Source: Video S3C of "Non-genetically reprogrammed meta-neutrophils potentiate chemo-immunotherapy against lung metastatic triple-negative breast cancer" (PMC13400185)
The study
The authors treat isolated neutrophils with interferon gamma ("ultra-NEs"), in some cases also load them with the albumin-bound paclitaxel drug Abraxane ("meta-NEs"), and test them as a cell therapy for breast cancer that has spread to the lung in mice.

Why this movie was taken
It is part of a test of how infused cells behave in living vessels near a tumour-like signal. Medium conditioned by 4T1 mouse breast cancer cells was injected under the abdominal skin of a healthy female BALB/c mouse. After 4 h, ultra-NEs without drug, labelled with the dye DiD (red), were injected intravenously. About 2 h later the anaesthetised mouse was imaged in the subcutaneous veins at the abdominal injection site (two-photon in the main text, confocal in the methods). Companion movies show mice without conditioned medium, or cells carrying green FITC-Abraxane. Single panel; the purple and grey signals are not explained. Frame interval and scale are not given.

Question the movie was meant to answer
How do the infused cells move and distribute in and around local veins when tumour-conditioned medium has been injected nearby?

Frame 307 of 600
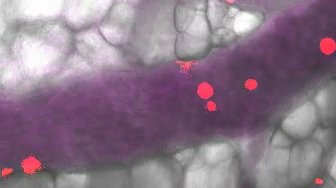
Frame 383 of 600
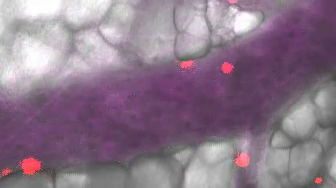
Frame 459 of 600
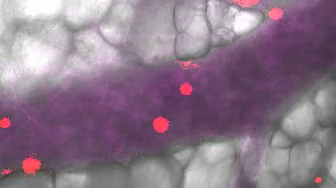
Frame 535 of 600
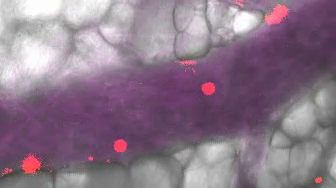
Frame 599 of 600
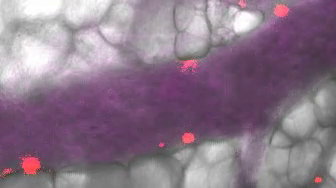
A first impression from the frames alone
Sub-cell labelled bodies move at rolling pace before the late roller becomes visible. Tiny labelled spots are already on the lower wall by frames 513-535 and occupy successive downstream positions through 547. A roller is clear by 564-581 with a small body behind it, and the gap widens by 599. The trailing body may thus not have been shed after the roller appeared. The spots could be independently rolling fragments, out-of-focus tips of one cell, or tethers and fragments left by a previous roller. Rolling neutrophils in other work form long membrane tethers and slings and can shed fragments, and fragments that retain selectin ligands might roll on their own.

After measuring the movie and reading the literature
Small labelled speck creeps along vein wall
In one movie, one speck much smaller than an infused neutrophil creeps along the vein wall in stops and starts, is overtaken by one rolling cell and then apparently by a second, so it was probably not shed by the later cell it ends up behind.

What cannot be tested comes first. This is one body in one compressed, single-plane movie, with no depth and no second marker, so its true size and neutrophil origin are unproven.

Neutrophils rolling on an inflamed vein wall pull out membrane tethers, and broken tethers can leave pieces behind. The first reader asked whether a small labelled body trailing a late roller had existed before that roller came into view. It very probably had.

A compact spot, about one eighth of a roller's area and a tenth of its signal, is on the lower wall from frame 506. It lies ahead of an earlier full-size roller that the reader did not connect with it. That cell covers the spot at 516-522 and leaves it behind. The spot moves on, nearly pauses at 531-540, and reaches x~120 by 560. The late roller first shows as flecks at 544, 30 px upstream, and catches up at 559-561; a small body parts from its rear at 576. The gap then closes, reopens and reaches about 27 px at 600. The spot averages about 1.15 px/frame before the second encounter, against 2-3 for the two rollers and 100-130 for free cells. It is held by the wall rather than carried.

The second spot, at x=108, is stationary from 526 to 547. It may have arrived from flow and may have been picked up at 548, but the signals do not add.

The strongest rival is a whole cell mostly out of focus or weakly labelled. The display looks thresholded, the late roller itself enters as a small patch, and the spot's area ranges from 8 to 40 px over the full track. Against this, over 530-545 it keeps its size and compactness while the incoming cell is loose and grows, and in-focus rollers pass almost through its position. A sling tip is unlikely, because the spot moves while no roller is near. That the bodies before 560 and after 576 are the same is inferred across 15 hidden frames; a tail on the roller at 570-575 leaves fresh shedding possible.

None of three companion movies gives a clean repeat.

The paper mentions cells that rolled or adhered but no fragments; small dots in Fig 3F pass unremarked. Neutrophil-derived pieces left on vessel walls are known, as is vesicle binding to endothelium. What may be new is a piece that creeps and is overtaken. Fragment, dye-carrying platelet and dye aggregate all remain open: a modest new case of a known kind.

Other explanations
1. Cap of an out-of-focus or weakly labelled whole cell, about 25%. For: display looks thresholded; roller 2 itself first appears as a 20-px patch; the spot's size varies 8-40 px over the full track; S3D bodies shrink with focus. Seven other small-area tracks in the main movie (median 12-32 px, 8 frames or more, away from the image edges) move at 0.7-3.2 px/frame and were not separated from defocused cells. Against: 20-24 px and compact over 530-545, while the incoming cell is loose and grows; roller 1 passes with centres about 5 px apart and roller 2 nearly on the same line, although cells are about 14 px wide. Not excluded without depth.
2. The body behind roller 2 is a newly shed tail and the leading spot merged or was lost: about 25%, for the post-576 body only. For: tail at 570-575; forward jump of about 20 px between 582 and 588. Against: similar size, compatible speed. Does not affect 506-560.
3. Sling or tether tip still joined to a roller, about 8%. For: lies ahead of then behind roller 1. Against: it keeps moving after roller 1 has gone and before roller 2 is visible; no strand seen, though a strand could be below display threshold.
4. Dye aggregate or host platelet carrying transferred DiD, about 20-25% (a subtype of the independent body). Nothing here separates it from a neutrophil fragment.
5. Compression or noise, under 3%: frame-to-frame continuity.

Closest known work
Nearest opened: PMC8230032 (review). Tethers of rolling neutrophils break between anchor and cell in living vessels, leaving 'elongated neutrophil-derived structures' that recoil to spheres in about 4 h. Same: neutrophil pieces on the wall of vessels with rolling cells. Left as new: a small round body that creeps along the wall and is overtaken by intact rollers, if it is a fragment; its origin is unseen here.
PMC4928115 (opened; abstract): tethers and slings of rolling mouse neutrophils in a flow chamber; breakage gives a forward microjump. Differs: structures attached to the cell.
PMC5607152 (opened; review): extracellular vesicles bind endothelium by PSGL-1/P-selectin and phosphatidylserine. Differs: mainly platelet vesicles; no stop-and-go movement in the passages read.
PMC13419584 (abstract only): motile anuclear neutrophil cytoplasts in lung capillaries. Differs: organ and confinement.
The primary report on elongated structures was not found by two searches and not opened, so creeping fragments may already be described there.

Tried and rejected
Frame duplication and drift: none. Wall kymograph for continuity: continuous except where covered by rollers. Lower threshold to find the spot before 506: absent, so its origin is unknown. Summed signal for merging at 548: not additive, so undecided. Same-event search in S3A, S3B, S3D: no clean repeat; small S3D tracks flicker between 8 and 136 px. Companion-movie time stamps: illegible, so no speeds in micrometres per second. Constant size over the entire track: rejected, it varies 8-40 px.

